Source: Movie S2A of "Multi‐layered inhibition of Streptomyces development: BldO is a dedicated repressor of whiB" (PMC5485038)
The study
The authors work on Streptomyces venezuelae, a filamentous soil bacterium that grows as branching hyphae and can form spores in liquid culture. They delete the gene bldO, which encodes a putative transcription factor, and compare the mutant with the wild type and the complemented strain.

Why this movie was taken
To follow the bldO null mutant live. Fresh spores were loaded into a B04A microfluidic plate and fed flowing nutrient broth (DNB) at 30 °C. The strain carries an FtsZ-YPet fusion that marks cell division sites, but its fluorescence is in the companion movie S2B; this file is one greyscale DIC panel with no fluorescent marker (100x oil objective, 150 ms exposure). Images were taken every 20 min and play at 5 frames per second. The clock at top left (hours:minutes after the first image) runs from 00:00 to 20:40; the plate was equilibrated for 2 h before imaging. No scale bar is visible in the two frames checked.

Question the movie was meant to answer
How do cells lacking bldO grow and develop over time, and what form do they take at each stage?

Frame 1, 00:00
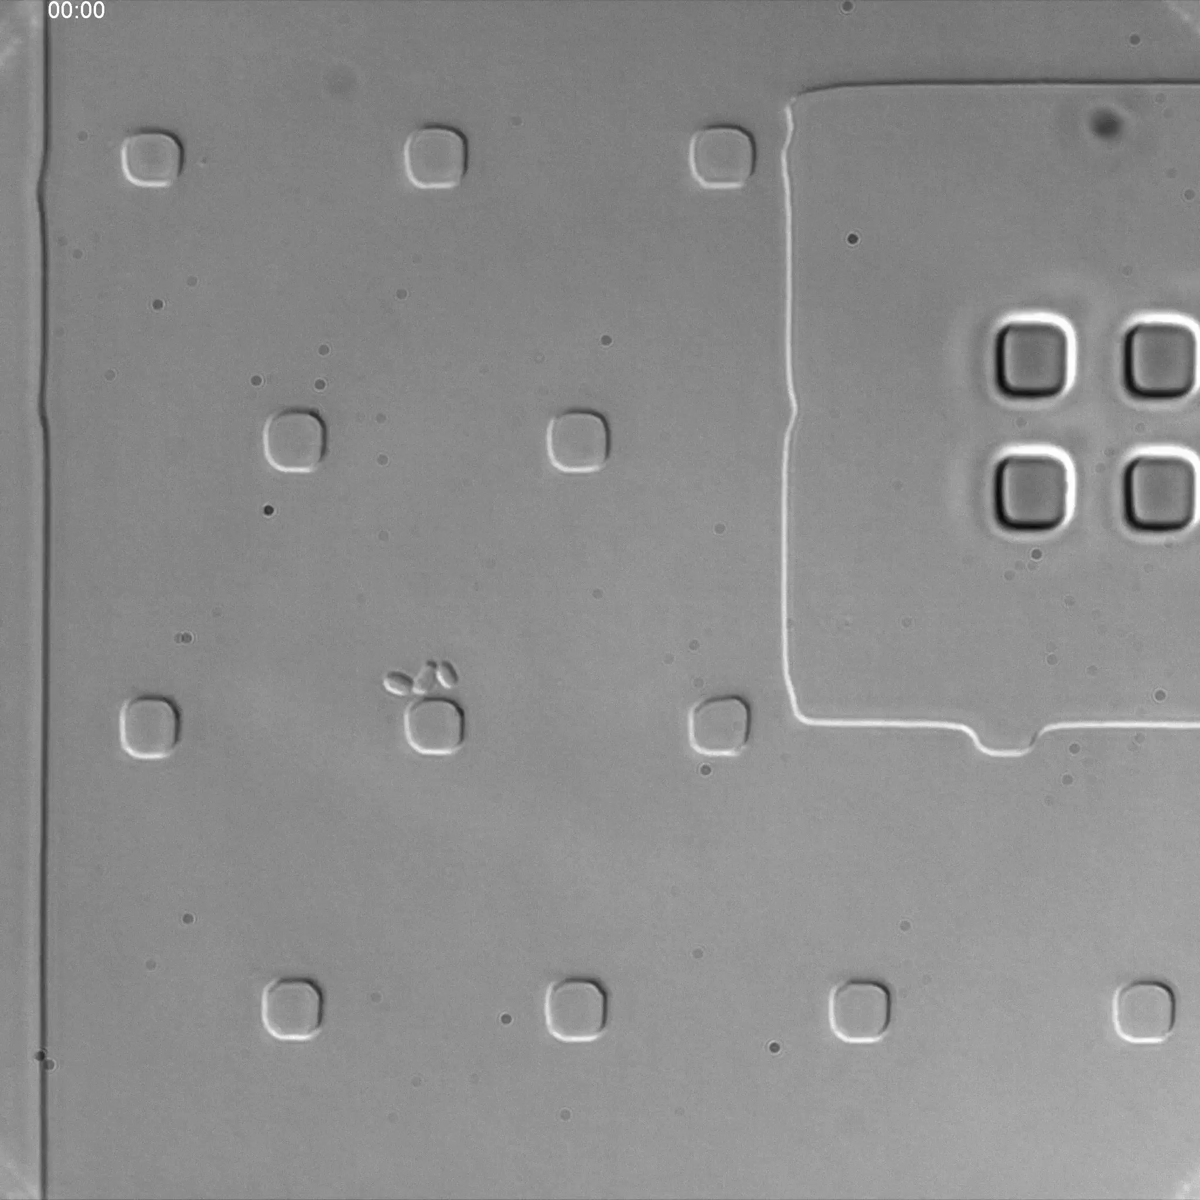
The organism here is a *Streptomyces venezuelae* strain lacking bldO, starting from a small cluster of spores. In the wild type, a spore takes up water, restarts metabolism and pushes out one or two germ tubes. These elongate only at their tips, where DivIVA-based polar complexes direct new wall synthesis, and side branches build a mycelium. Vegetative hyphae lay down occasional cross-walls that leave long multigenomic compartments. Later, FtsZ assembles into ladders of regularly spaced rings that cut sporulating hyphae into unigenomic spores. Bld regulators control when the colony leaves vegetative growth, some by activating development and others by holding it back. The experiment asks where BldO acts in that sequence; FtsZ-YPet is invisible in DIC, so form alone must tell us here.

About four spores sit together against one support pillar, the only evident cells in the chamber. They are short, smooth ovoids with no clear germ tube, so polar growth has not visibly begun despite the 2 h equilibration. The middle one looks lobed, which could be two touching spores or an early outgrowth. They may already be swelling, but one frame cannot show that. Their ovoid form does show that this mutant could complete sporulation in the culture that produced them.

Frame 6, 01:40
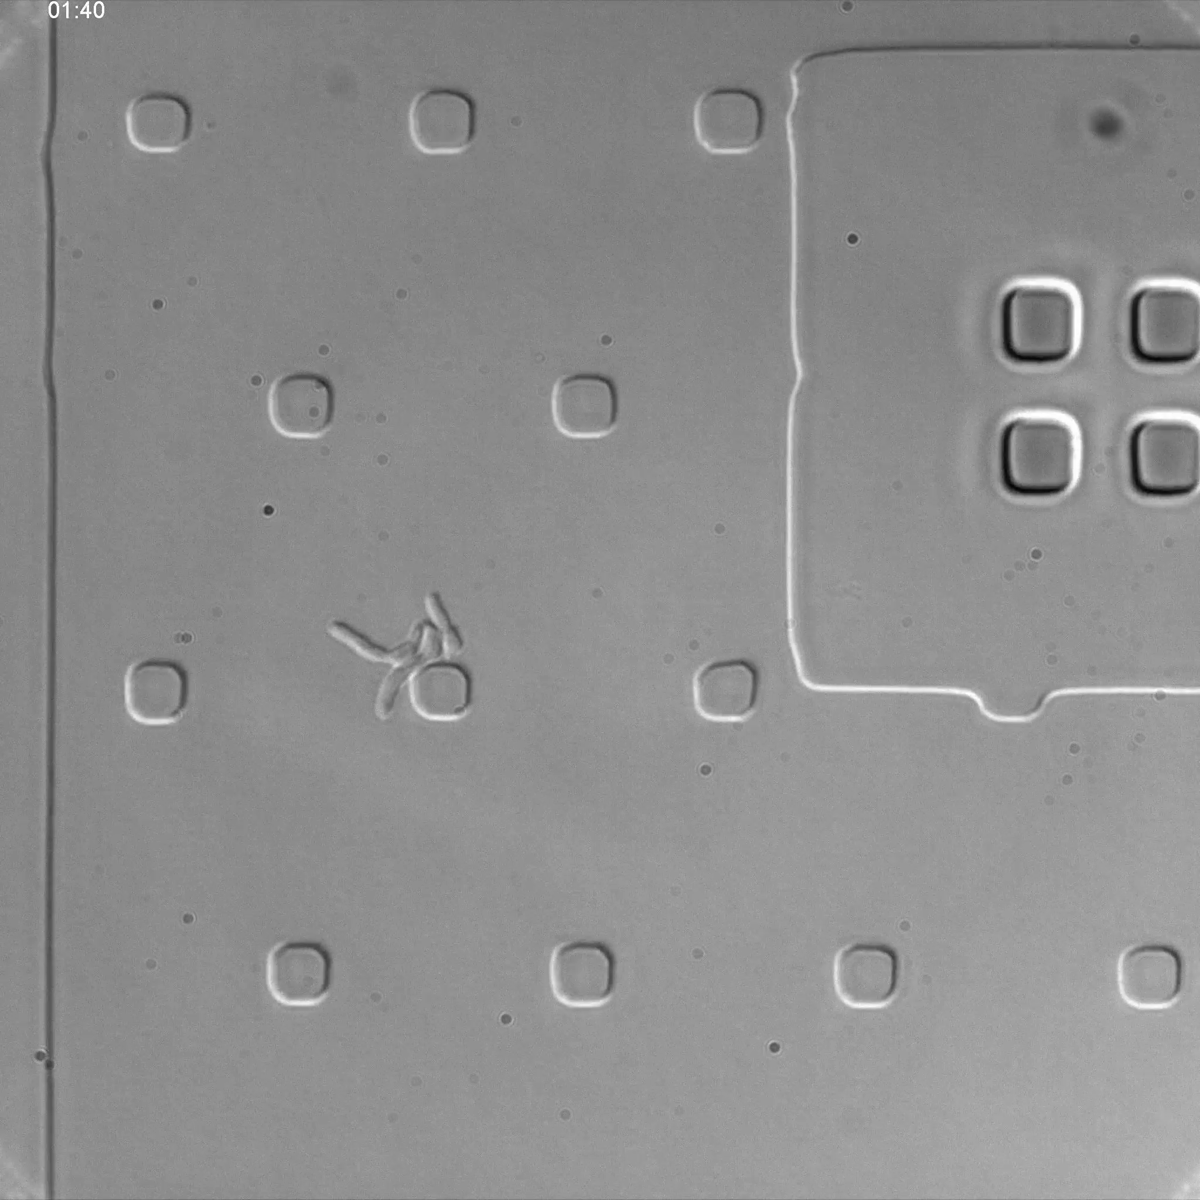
The mutant spores have germinated and switched to polar growth. After little visible change in the first 20 min, the outermost spore begins to extend away from the cluster by about 00:40. By 01:00 several cells are elongating, and by 01:40 germ tubes reach roughly two spore lengths, one growing outward, one down beside the pillar and one up from the opposite end of the cluster. The tubes stay narrow and roughly even in width as they lengthen, as expected if new wall is inserted at the tips, probably by DivIVA-organised complexes; DIC does not show the machinery itself.

Loss of bldO therefore does not prevent these spores from leaving dormancy, establishing polarity or starting hyphal growth. Whether the timing is normal needs the wild-type movie. The tubes overlap at the centre, so I cannot assign each to a spore or distinguish second germ tubes from early branches. No sporulation is visible.

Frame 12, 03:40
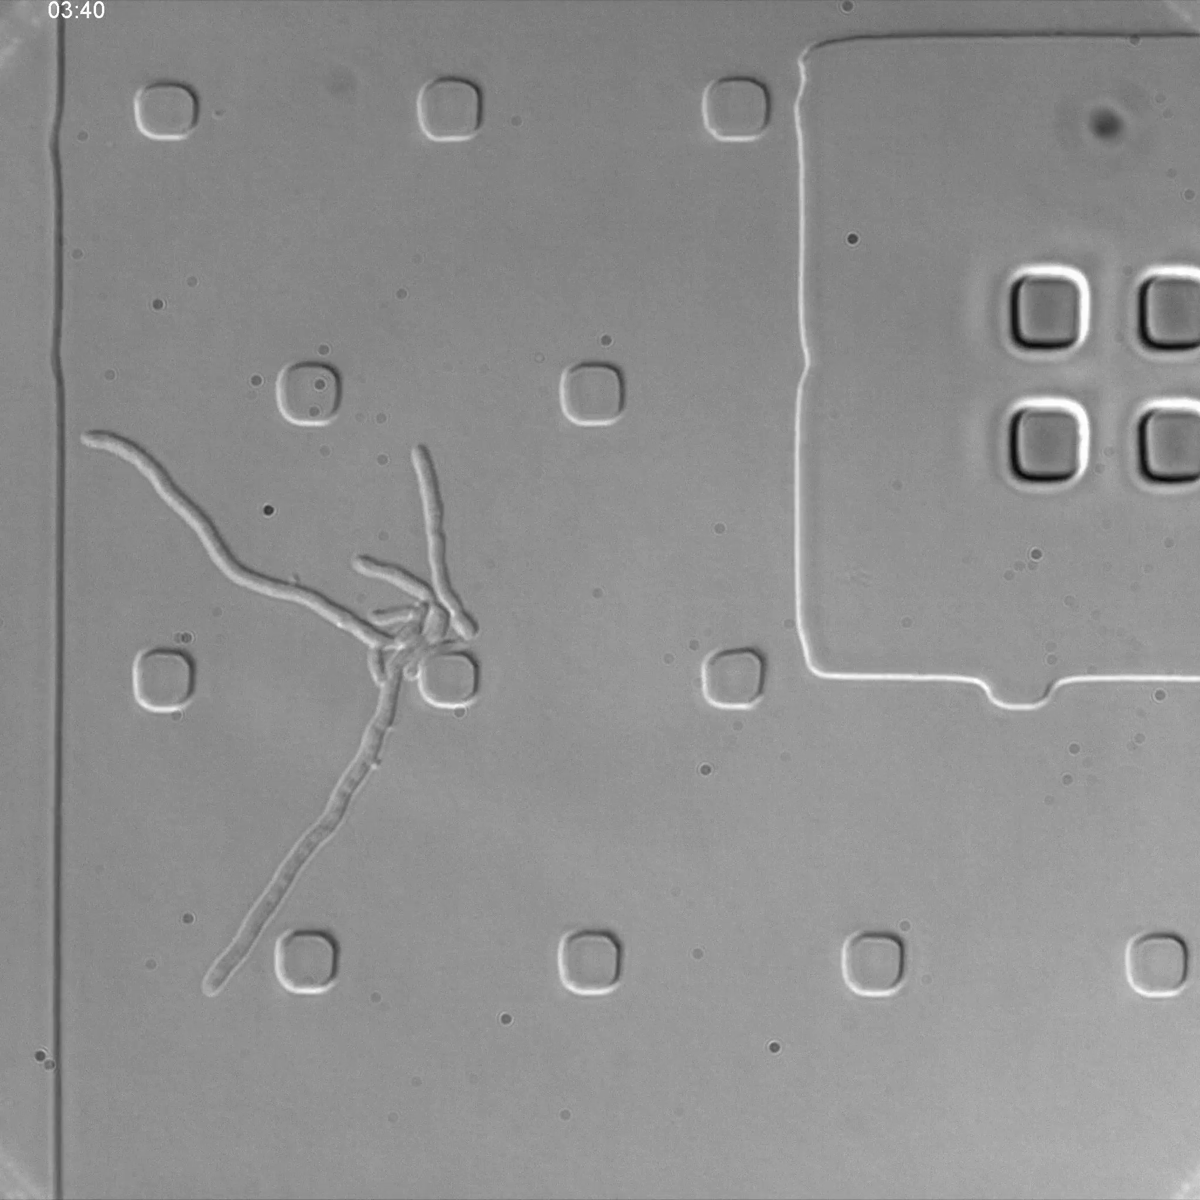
The mutant is now in active vegetative growth, extending its hyphae and starting to multiply its growing tips. The two leading hyphae have lengthened about five- to sixfold and now reach well beyond the pillar. Their tips advance roughly twice as far per 20 min at the end as at the start. In other streptomycetes, early tips speed up in this way because a lengthening hypha makes more cytoplasm and wall precursor to feed each tip; that probably applies here. The first bend in the outward hypha stays in place while its tip moves on, supporting tip rather than whole-length extension. The hypha growing upward lags.

Around the spore cluster, several short new outgrowths appear, the clearest from about 03:00. They could be side branches or late germ tubes. Tiny bumps on both long hyphae may be branch buds, or just adhering particles. The lower hypha has mottled cytoplasm, but neither regular constrictions nor spore chains, so no sporulation is evident without BldO at this stage.

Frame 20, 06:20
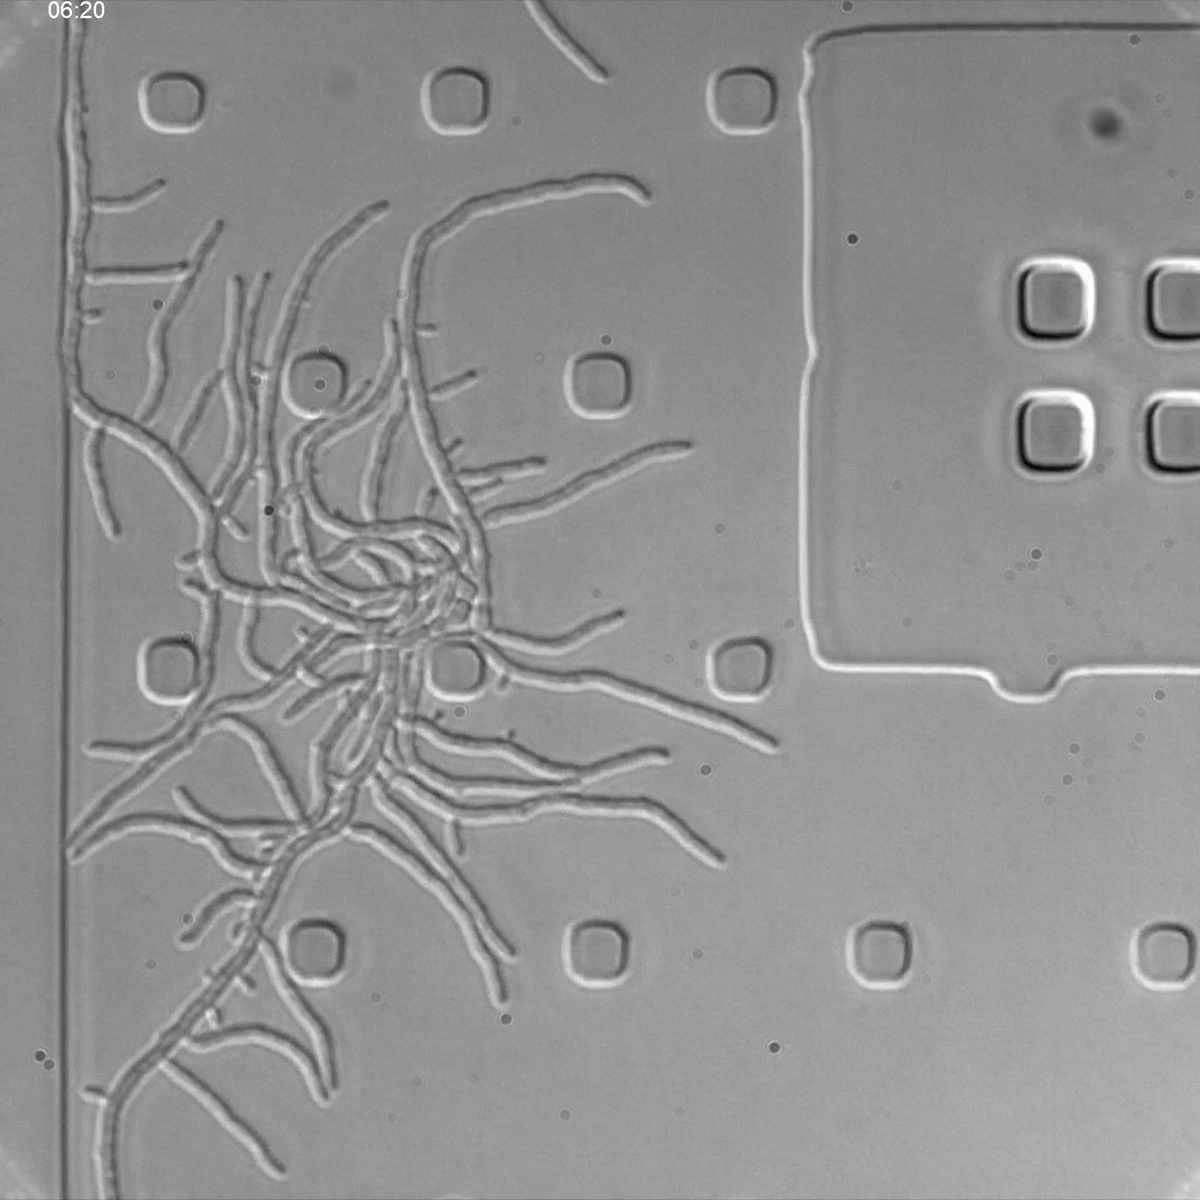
The mutant has shifted from lengthening a few hyphae to multiplying its tips, building a branched vegetative mycelium. From 04:00, side branches emerge near the spores and along older hyphal segments, then appear progressively further out while the growing ends stay largely bare. In *S. coelicolor*, tip polarisomes shed small DivIVA clusters that later seed branches behind the apex; the same probably happens here. The clearest bumps I left uncertain at 03:40 were branch buds, since branches grew from those positions.

Visible tips rise from about half a dozen to several dozen, so total growth accelerates as each branch adds a new extension site. The outward hypha meets the chamber wall around 04:00 and its tip turns to follow it. The lagging upper hypha gains a second outgrowth at its base, probably from the spore's opposite pole. Another hypha enters from outside the field by 06:00, probably from a neighbouring colony.

Without BldO, branching proceeds vigorously, and no spore chains are evident.

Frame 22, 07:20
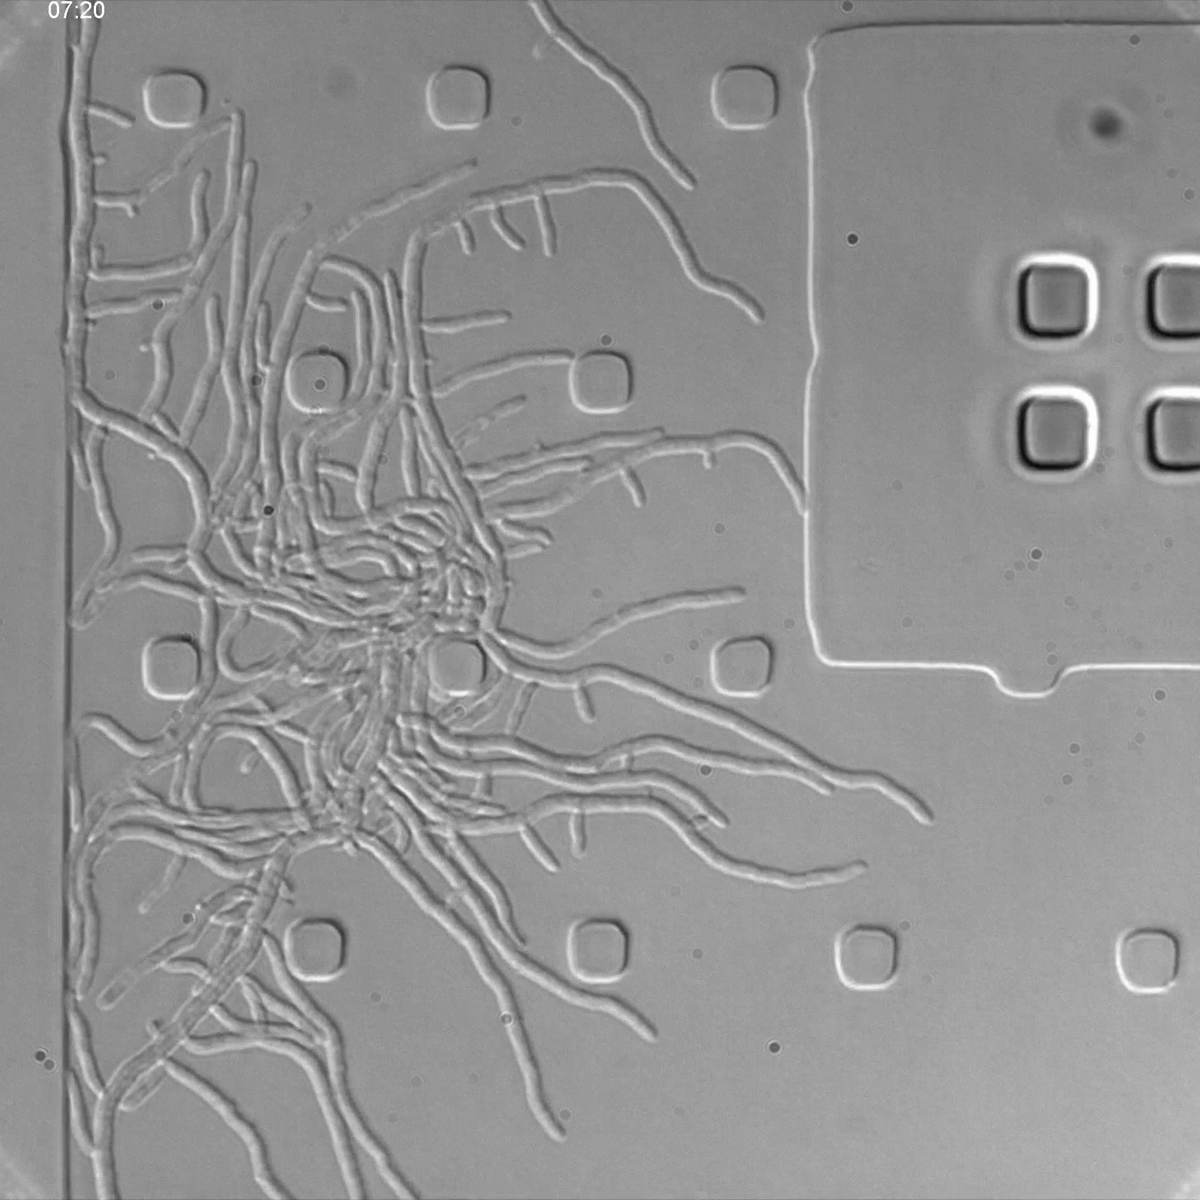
The mutant mycelium still looks vegetative in form, spreading outward while new branches fill in behind the front, but some hyphae are probably already preparing to divide. The leading tips toward open chamber advance by about the same distance in the first 20 min as in each later 20 min on average, so their early speed-up has probably levelled off. Total growth now rises mainly because tips multiply.

The arching upper hypha shows this clearly. By 06:40 small buds appear roughly a dozen hyphal widths behind its moving tip, and by 07:20 they are branches on its inner side. They lengthen more slowly than the parent tip, and the newest stretch stays bare. This fits branch sites seeded behind the apex, with young tips still gaining speed.

In the old centre, hyphae now cross and overlap, and some trunks bow outward, probably pushed by crowding. The lower trunk is mottled even where it lies alone, as it was at 03:40, so overlap cannot be the whole cause. No regular constrictions or spore chains are visible. DIC shows only outlines, however. In the companion FtsZ-YPet movie, rows of faint, closely spaced rings lie beside the brighter single rings in several hyphae by 07:20, an early sign of sporulation-type division.

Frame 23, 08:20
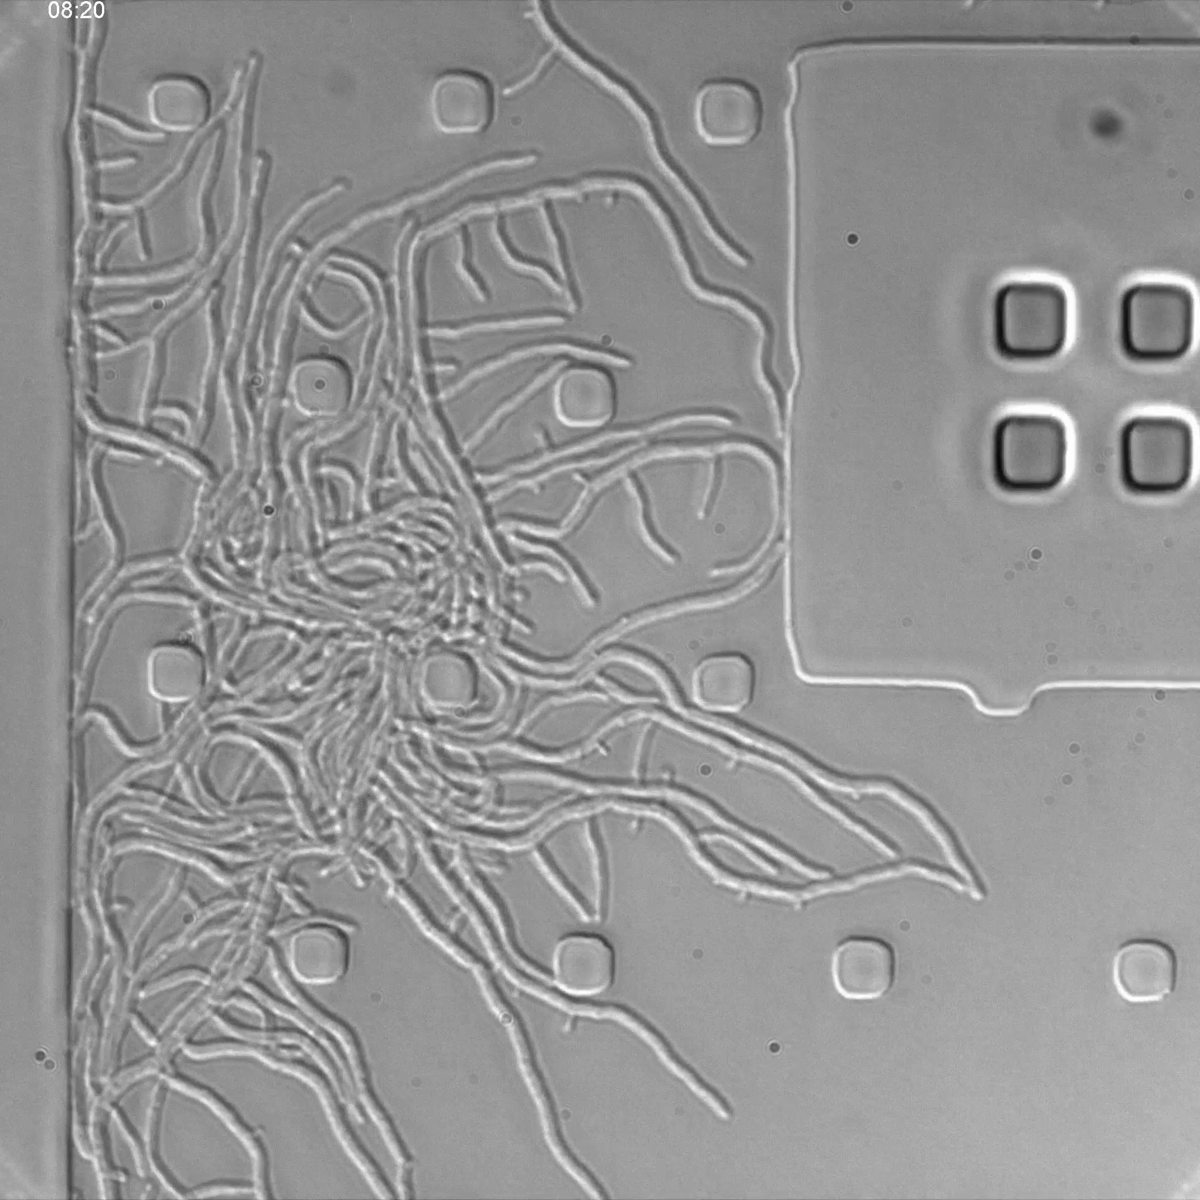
The mutant mycelium still branches, but its outward growth is slowing. Tips in open chamber advance roughly a quarter to two-fifths less per 20 min than in the previous interval. Crowding cannot explain this for tips with free space ahead. In *S. venezuelae*, sporogenic hyphae stop extending as ladders of FtsZ rings form [PMC4852455], and the companion FtsZ-YPet movie shows ladders along many older hyphae by 08:20, including one long hypha below the inner chamber. Entry into development is therefore a likely cause, though tips without clear ladders slow too.

The arching hypha's inner branches extend only about half as far this hour as its leading tip, supporting slower growth in young branches. Fresh buds appear along its older stretch, and the hypha from outside the field gains a side branch well behind its tip.

Tips that meet the inner chamber wall do not stop. The hypha touching it at 07:20 bends along it, then loops back toward the colony, while two others reach the same wall. The obstacle probably redirects the polar growth zone, and the new path is fixed as wall is laid down behind it.

The centre becomes more densely packed and swirled, probably from new branches and buckling. Hyphae keep smooth outlines with no spore chains at 08:20, so by form alone the colony still looks vegetative.

